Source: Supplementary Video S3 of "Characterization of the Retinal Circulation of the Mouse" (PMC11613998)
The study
The authors trace and measure the blood vessels of the healthy adult mouse retina, mainly in fixed NG2-DsRed retinas by confocal microscopy, and also image the retina in living mice with an adaptive optics scanning light ophthalmoscope (AOSLO).

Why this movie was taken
It is an example of the in vivo AOSLO imaging. The in vivo mice were healthy adult males of the NG2-DsRed line, anaesthetised (ketamine/xylazine, then isoflurane), with dilated pupils. Fluorescein was injected intraperitoneally to show the vasculature. Left panel: near-infrared reflectance (796 nm, phase contrast mode, no label). Right panel: fluorescence (488 nm excitation, 520/35 nm emission filter), reporting fluorescein. Both panels show the same location at the same time. Scale bar 10 µm. No clock is printed; the methods give a 25 Hz slow scan and 10 s videos, which would fit 248 frames, but the playback rate of this file is not stated. The depth, the retinal location and the mouse's age are not given.

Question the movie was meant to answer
What can be resolved in the vessels of the living retina in each of the two channels?

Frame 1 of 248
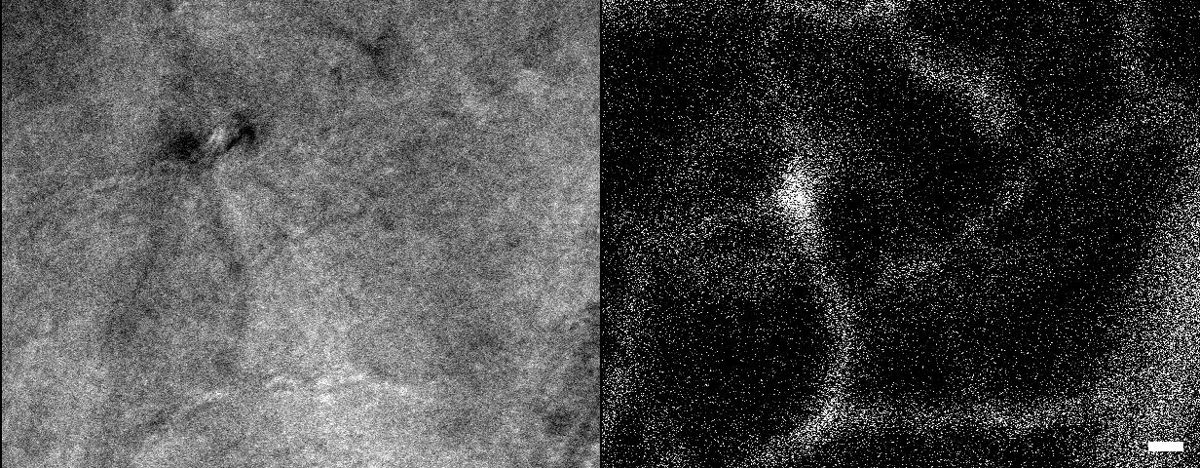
This is the blood supply of the inner retina in a living, anaesthetised mouse. Arterioles and venules are linked by capillaries of only a few micrometres, arranged in layered beds joined by vessels running between depths. Endothelium lines them, pericytes wrap them, and red cells squeeze through the narrowest segments nearly in single file, delivering oxygen to neurons. Fluorescein travels in the plasma, so its signal maps perfused lumen. The unlabelled near-infrared channel instead depends on refractive-index differences, so it can reveal vessel walls and passing blood cells. The movie tests what each channel resolves.

The network is already filled with dye: thin capillaries branch and rejoin around dark, vessel-free tissue, and one joins, or passes over, a much wider vessel at the edge of the field, whose type cannot be told from one frame. The brightest capillary runs to an intense spot, from which a fainter arm leaves sideways; this is probably a dye-rich junction, or a place where the lumen turns along the optical axis and more plasma is stacked in the light path. Close by, reflectance shows a paired dark and bright structure, perhaps the same place. It also traces the lower branch as a thin line, but no individual cell can be identified confidently. Flow cannot be judged until later frames.

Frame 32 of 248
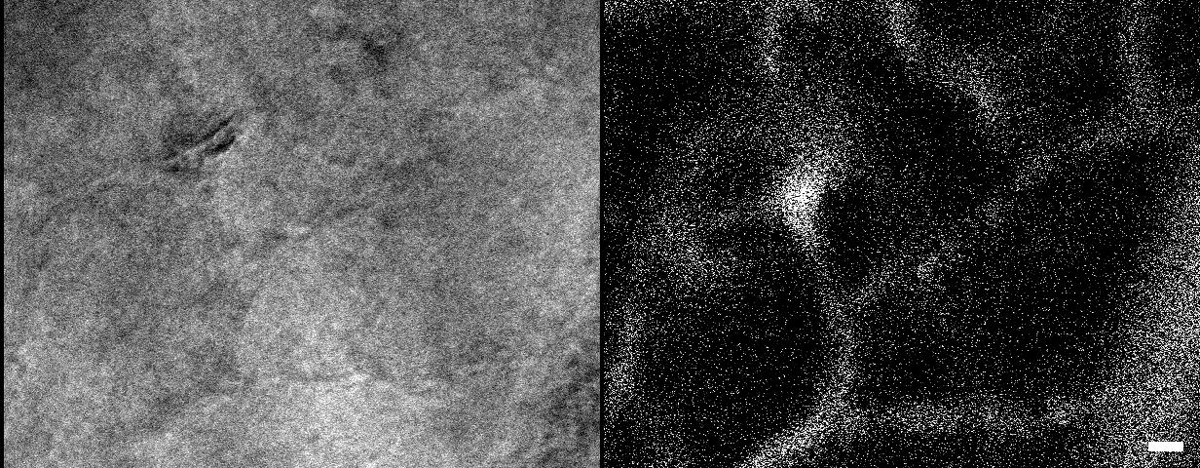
Blood streams through the capillaries while their layout stays fixed, so the plasma signal inside each segment changes almost completely from one frame to the next. In the oblique capillary across the central tissue the pattern of dye patches and gaps is displaced away from the main capillary by about 31 µm per frame, roughly 0.8 mm/s at 25 Hz. In the sideways arm and the branch above, patterns move away from the intense spot faster, near 1.8 mm/s. These lie within the 0.5–23 mm/s measured across mouse retinal vessels [PMC6516827]. Red cells exclude fluorescein and absorb the excitation light, so cell trains would make the gaps and plasma the patches. The main capillary has no traceable pattern, and its direction is open.

The intense spot is a junction, with arms leading sideways and onward, though a bend in depth may also contribute. Beside it, the reflectance structure switches between dark-and-bright clumps and thin paired lines, perhaps as blood cells pass between vessel walls. The tissue between capillaries stays mostly dark; the faint haze around the sideways arm comes and goes and does not build up as a leak would.

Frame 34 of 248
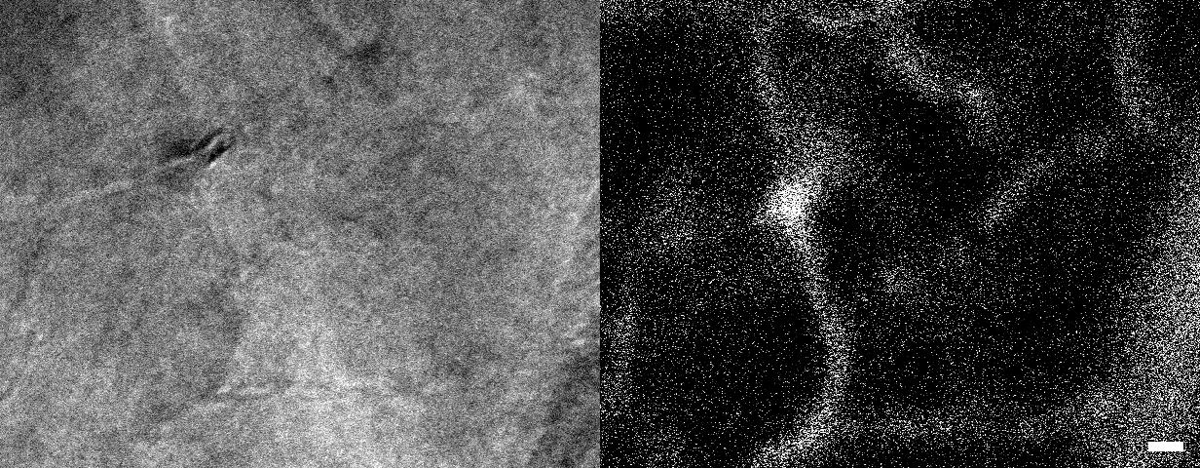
Blood cells and plasma alternate as they pass through these capillaries, redistributing dye within two frames (about 80 ms if recorded at 25 Hz). In the oblique capillary, the stretch next to the main capillary empties first and the dim zone then spreads along it, leaving dye mainly in the far half plus a patch nearby. A train of red cells entering from the fork would explain this. The dye-rich block ahead of it moves from about 16–42 µm to 48–74 µm from the fork in one frame, near 0.8 mm/s, the same direction and speed as before.

Plasma signal also fills the branch above the intense spot, making it nearly continuous with the main capillary and strengthening the junction reading. The sideways arm itself is weak in the middle frame; what brightens then is a hazy band beneath it, probably a capillary above or below focus. The reflectance structure extends into a thin thread, then compacts, possibly because the cell content of the vessel changes.

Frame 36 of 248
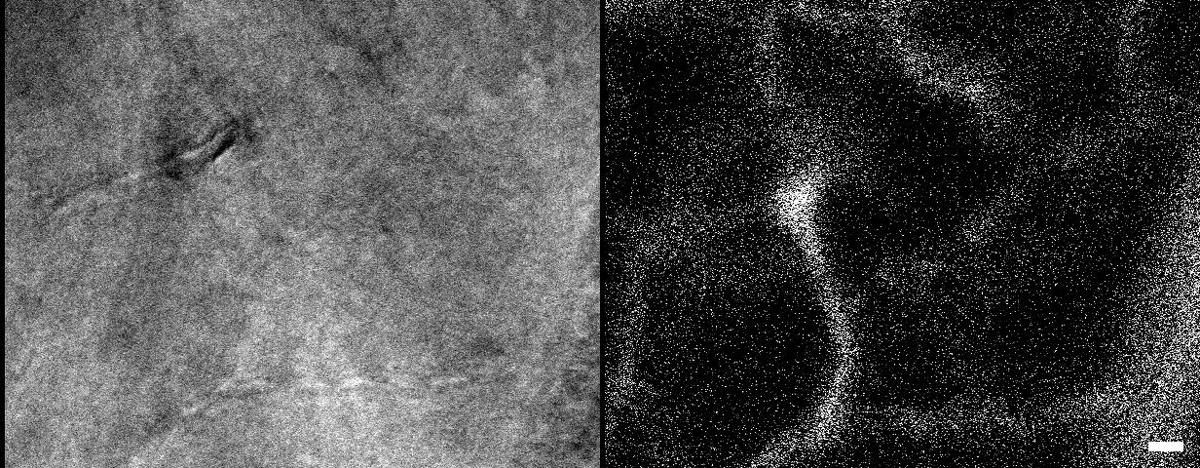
Blood keeps passing through the oblique capillary as alternating red-cell trains and plasma gaps, and its direction is again away from the main capillary. The dye-rich block that led the earlier cell train reaches the far end one frame later, about 30 µm further on. A fresh patch beside the fork is followed in the next frame by dye about 30 µm along, again near 0.8 mm/s at 25 Hz.

The main capillary does not hold its signal steadily: the stretch below the intense spot thins to a faint line for one frame and refills in the next. The wide vessel keeps its dye, as expected where a wide lumen averages over many cells. The sideways arm stays faint.

Reflectance now shows thin paired lines along the sideways arm and part of the lower branch, probably walls or the cell column. Both lie about 10 µm from their dye counterparts in the same direction. Such a constant mismatch suggests a channel offset, making the paired structure probably the intense spot itself rather than a neighbour.

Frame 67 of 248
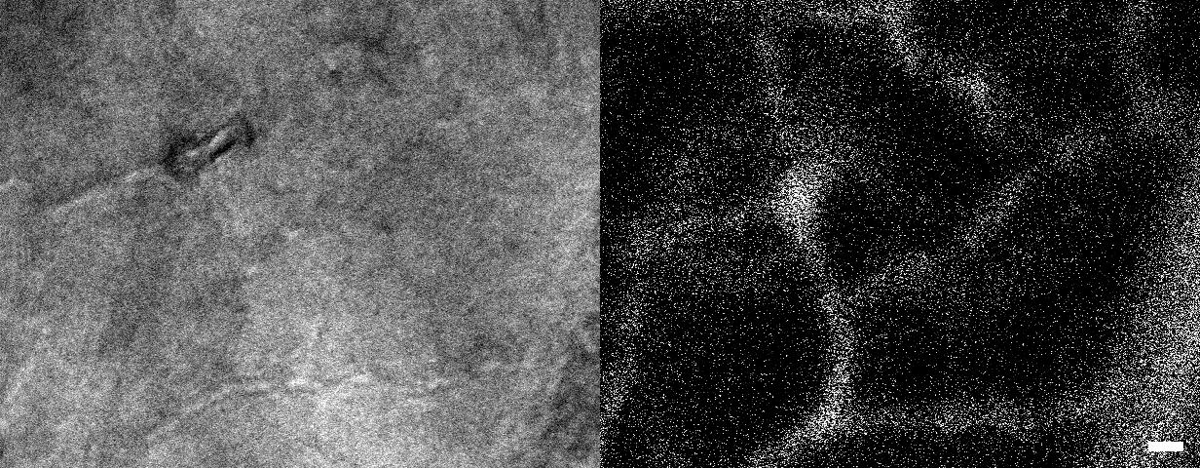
Plasma and red cells stream outward from the junction spot along several capillaries. Over this interval the dye pattern in the sideways arm and in the branch above moves away from the spot by about 65 µm per frame, and that in the lower side branch moves from the bend toward the wide vessel by about 70 µm, all near 1.7 mm/s at 25 Hz. In the capillary above the oblique one, which the branch above curves round to join, dye advances more slowly toward its visible end.

The main capillary flickers from frame to frame: its lower stretch nearly empties once, the spot is intense one frame later, and the stretch below the spot is dim again now. The oblique capillary happens to be almost continuous in this frame, but it and the main capillary vary independently, so the movie shows no exchange of plasma between them.

In reflectance, thin lines intermittently extend down and up from the paired structure, matching the main capillary and the branch above. This strengthens its identity as the intense spot. It showed one dark band with a bright edge when the dye was most intense and now has a bright core inside a dark rim, perhaps because cells replace plasma. Single cells remain unresolved.

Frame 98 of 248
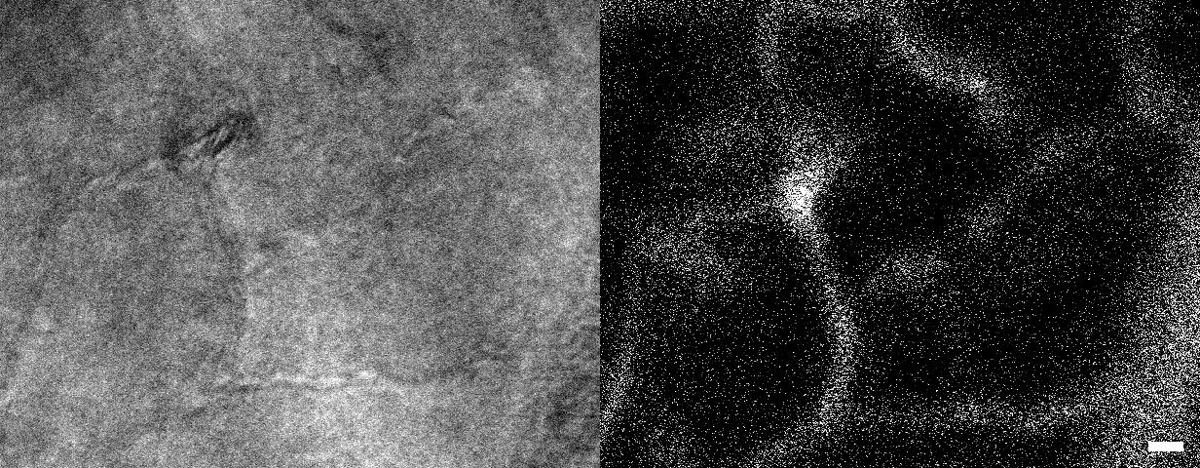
Blood continues to leave the main capillary through both visible branches. Dye patterns move outward along the oblique capillary at about 30 µm per frame and along the lower side branch toward the wide vessel at about 73 µm, roughly 0.7 and 1.8 mm/s at 25 Hz. The main capillary changes in single-frame steps: it is dim along its length about a third of the way through, dim again near the end, and then fills into a continuous bright column with an intense spot in the next frame, before returning to an average level now. The oblique capillary holds patches or a thin line at both high and low main signal, so the two do not clearly alternate.

A hazy patch of dye comes and goes below the sideways arm. Because it weakens between appearances instead of accumulating, it is probably plasma in a capillary above or below focus, not a leak.

Reflectance traces a thin line down the main capillary to the lower branch, and briefly outlines the oblique one, which supports the channel offset. When the main column is brightest the spot becomes a dark band with a bright edge, the same pattern as at the previous dye peak. This suggests that the contrast follows what fills the vessel. Single cells remain unresolved.

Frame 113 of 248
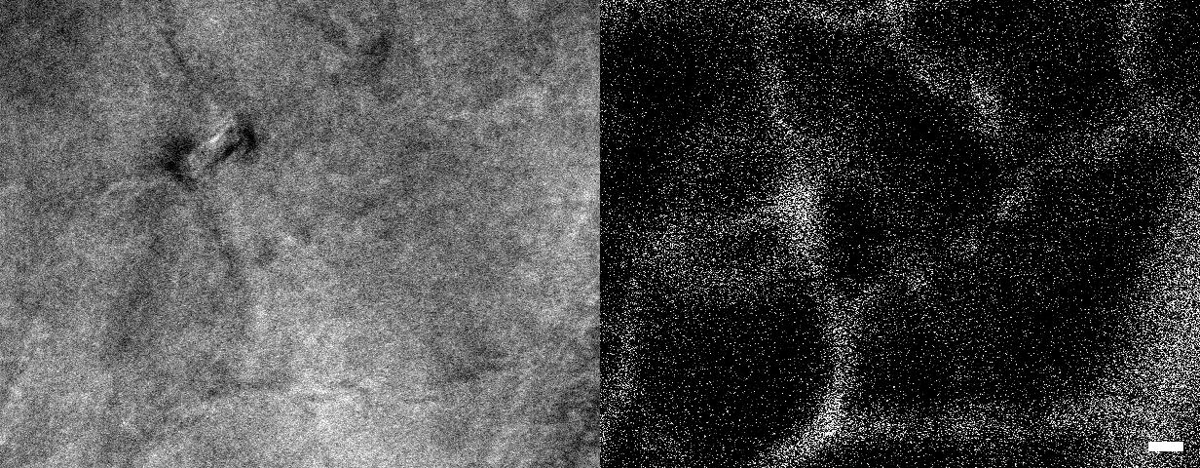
Red cells probably occupy the junction spot and the main capillary just below it now, while plasma fills the vessel farther down. The main capillary was a bright column at the start of the interval and one frame ago was still full below the fork; now the spot is weak and the stretch under it is thin. The oblique capillary holds a string of dye patches that reaches the main one. These could be plasma gaps between cells, but cells move while each frame is scanned, so the spacing is not a true cell interval. Blood has so far run from the fork into this branch, so it drains the main capillary and does not feed it.

The haze around the sideways arm now shows as a broad band beneath the arm. Over these frames dye tends to pass from below the arm round to above it, so the haze is probably a capillary loop lying above or below focus, crossing under or over the arm.

The spot dims as its reflectance core brightens and its rim darkens, the reverse of its appearance when filled with plasma. Red cells replacing plasma would produce both changes.

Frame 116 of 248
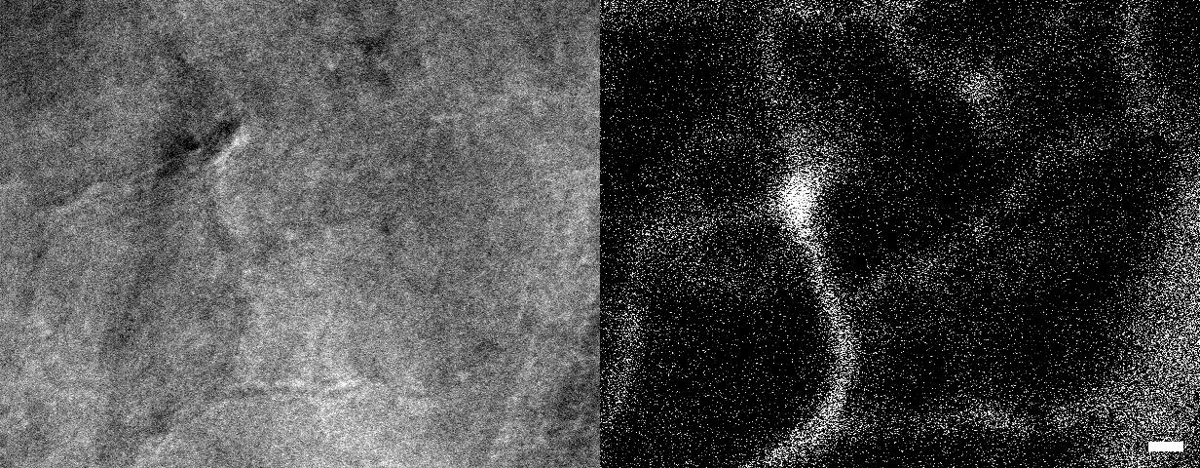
Plasma has refilled the main capillary below the junction spot, probably as red cells there became sparser. The gap just below the spot stays thin for two frames, then within one frame becomes a continuous bright column down to the bend, while the spot intensifies. No front crosses it; filling about 60 µm between two frames implies at least about 1.5 mm/s at 25 Hz, too fast to show direction. The oblique capillary changes from patches to a fainter, thin line, and the capillary beyond keeps its own pattern. Vessels that brighten and fade independently argue for changing cell content in each one, rather than a shift of focus affecting all of them.

Reflectance agrees. The spot's bright core gives way to a dark band with a bright edge in the frame when its dye peaks, as at earlier peaks, and the line down the main capillary changes from dark to faintly bright. In this kind of phase-contrast imaging red cells are known to show the inverse contrast of capillary walls [PMC8842443], so cells giving way to plasma would reverse the pattern. No single cell can be followed.

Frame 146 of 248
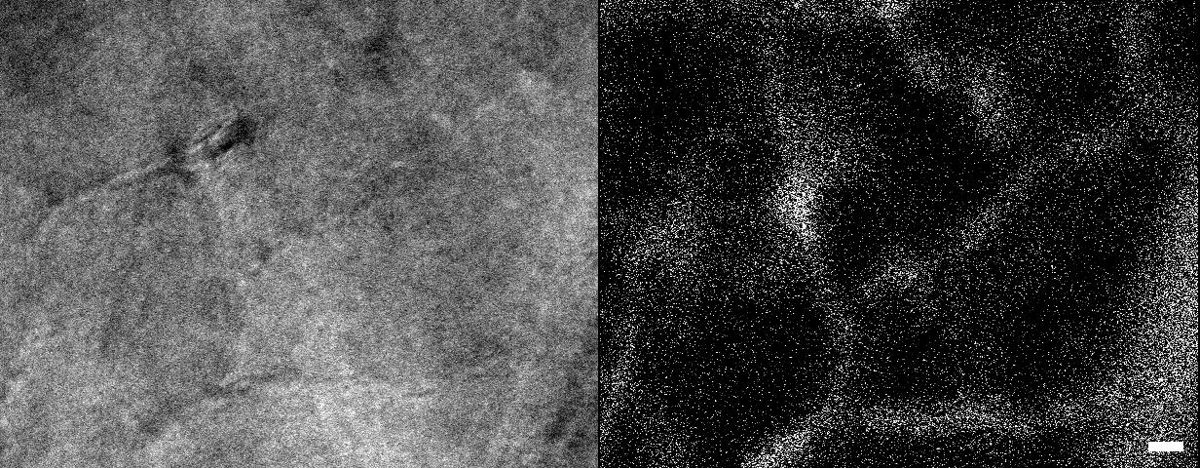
Red cells have probably just entered the main capillary. It carries dye through most of the interval, flickering around its usual level, and is well filled one frame ago with an intense spot. Within the last single frame (40 ms at 25 Hz) most of its signal is lost, the lower stretch falling to about half, and the spot dims. The lower side branch is at the same moment a bright, continuous column, stronger than in the frame before, and the oblique capillary keeps dye in its far half and a patch near the fork. The wide vessel stays filled, so dye supply and illumination have not failed. Each capillary therefore carries its own sequence of cells and plasma. This is one frame, and the main and oblique capillaries did not alternate over the interval, so it is not evidence for steady partitioning at the fork.

Dye continues to move away from the spot along the branch above and toward the visible end of the capillary it joins.

In reflectance, the sideways arm sharpens into a dark-edged line and the spot's core brightens between dark edges, as it does when dye is low. The lower side branch's line darkens as its dye rises. Single cells remain unresolved.

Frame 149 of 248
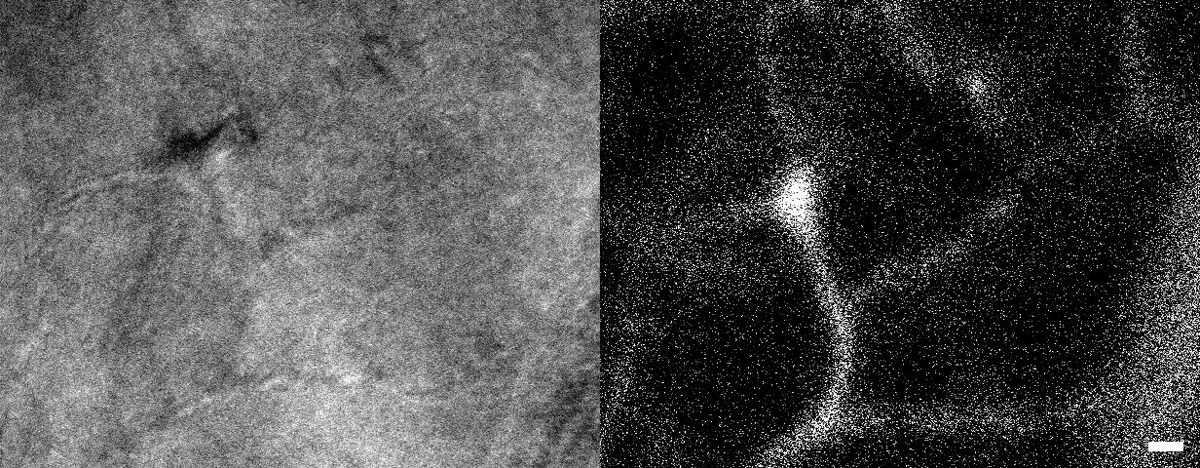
A train of red cells can be followed along the oblique capillary. Its first 40 µm or so from the fork is dim one frame into the interval; in the next frame the dim stretch lies about 25–75 µm along while fresh dye has entered behind it, and now dye extends from the fork into the middle of the branch. The train has advanced by roughly 30 µm per frame, near 0.8 mm/s at 25 Hz, again away from the main capillary. Dye first lost, then present only near the fork, then continuous is what such a passage should look like.

The main capillary regains plasma almost at once. Nearly empty three frames ago, it shows a continuous column from the junction spot to the lower bend one frame later, then brightens as the spot intensifies. Refilling about 60 µm in one frame needs at least 1.5 mm/s, and no front is visible, so its direction stays open.

In reflectance the spot's bright core becomes mostly dark with a bright edge as its dye peaks, and the lines along the sideways arm and lower side branch also reverse contrast. Changing cell content explains both channels. Single cells remain unresolved.

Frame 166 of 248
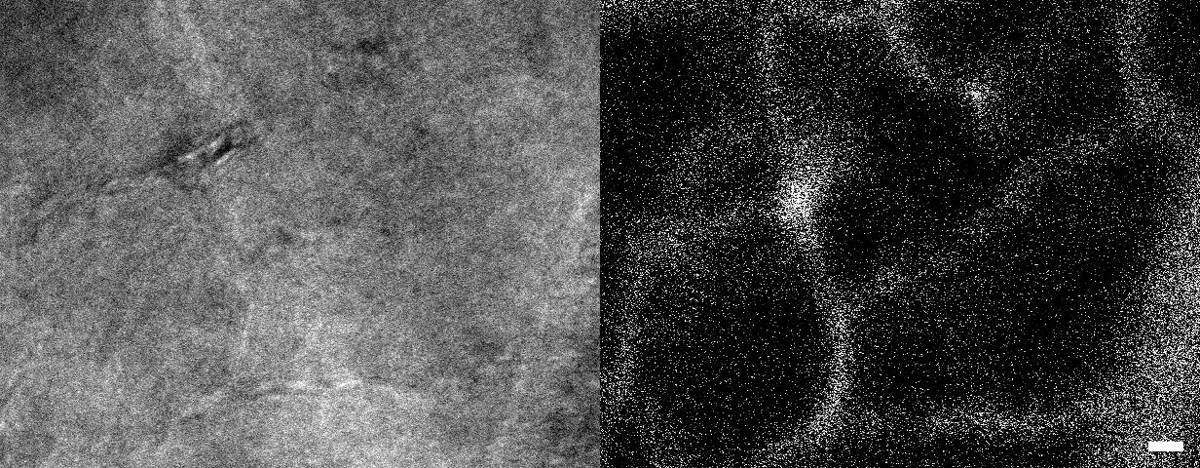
Plasma and red cells keep replacing one another in the main capillary and junction spot, with no phase lasting more than a few frames. The spot and main column dim in the first frame, are intense again around two thirds of the way through, then dim, partly recover and are weak again now in the upper stretch. Signal in one frame says almost nothing about the next, as expected when the blood in the whole main capillary is exchanged between frames. The oblique capillary changes on its own schedule and is now faint and patchy.

The sideways arm curves as a faint but nearly continuous line into the neighbouring capillary, strengthening the suggested link and outlining a capillary mesh around dark tissue. The haze beneath it shifts without building up, still arguing for an out-of-focus capillary and against leakage.

In reflectance, the spot is a dark band with a bright edge at its dye peak and shows bright streaks between dark edges now that dye is low. The branch above it also changes from dark to bright. These reversals follow the vessel contents. Single cells remain unresolved.

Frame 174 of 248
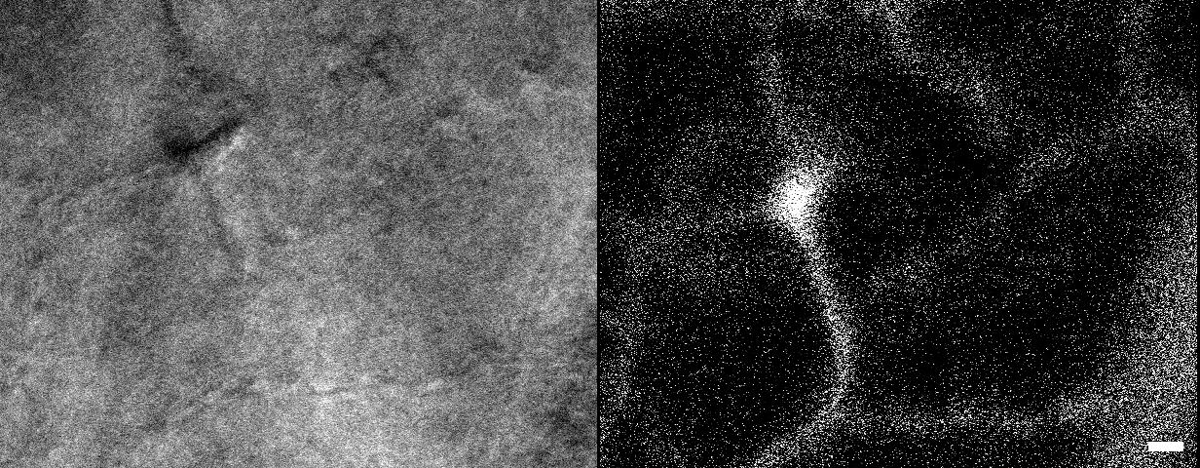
Plasma signal returns to the main capillary and junction spot over about seven frames (roughly 0.3 s at 25 Hz), in uneven steps. One frame in, the stretch just below the spot is weak while the lower main capillary is bright, which fits red cells lying between the two junctions. The oblique capillary reaches the main one as a thin line, but blood in that branch has been moving away from the fork, so it is not feeding the lower vessel. The spot and the stretch below it then recover without a traceable front, and in the last frame form one narrow, bright column.

The oblique capillary has become poor in dye by then, with a faint patch left toward its far end. The capillary above it and the neighbour beyond the sideways arm are also near or below their usual level. Separate runs of cells would explain this without a change of depth.

Reflectance changes with the dye: within the last frame the spot's streaked core becomes a single dark band with a bright edge, the plasma-filled appearance seen at earlier peaks. Single cells remain unresolved.

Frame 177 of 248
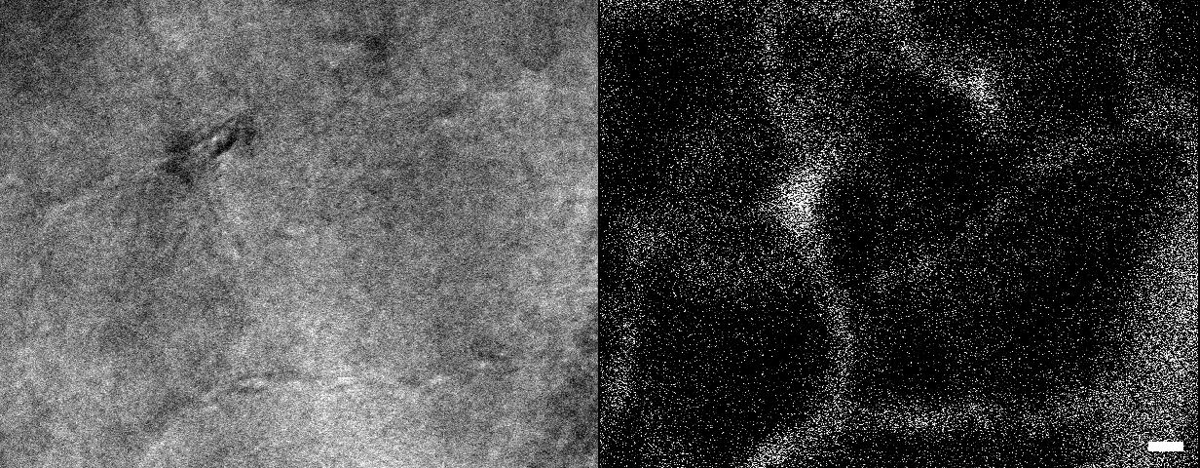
Blood in the oblique capillary has briefly paused. A dye patch toward its far end stays in place through these four frames (about 0.12 s at 25 Hz), and a small dark-and-bright feature at the matching place in reflectance stays there too. At its earlier speed the contents would have travelled about 100 µm, the whole visible length. The rest of the branch is poor in dye, so it is probably packed with red cells. The vessel converging on its far end also keeps much the same pattern, which suggests a hold-up at or beyond that meeting point. A white cell squeezing through or a momentary pressure balance could do this, but no cause is visible. Capillary stalls occur in healthy mouse retina, though those reported lasted seconds to minutes [PMC8842443].

Other vessels keep changing. The main capillary still carries a bright column one frame in, then weakens as the spot dims. The capillary above the oblique one gains a compact bright patch near its visible end, perhaps where it turns in depth. The haze below the sideways arm again shifts without accumulating.

In reflectance, the spot's dark band breaks into clumps, then bright streaks, as its dye falls. Single cells remain unresolved.

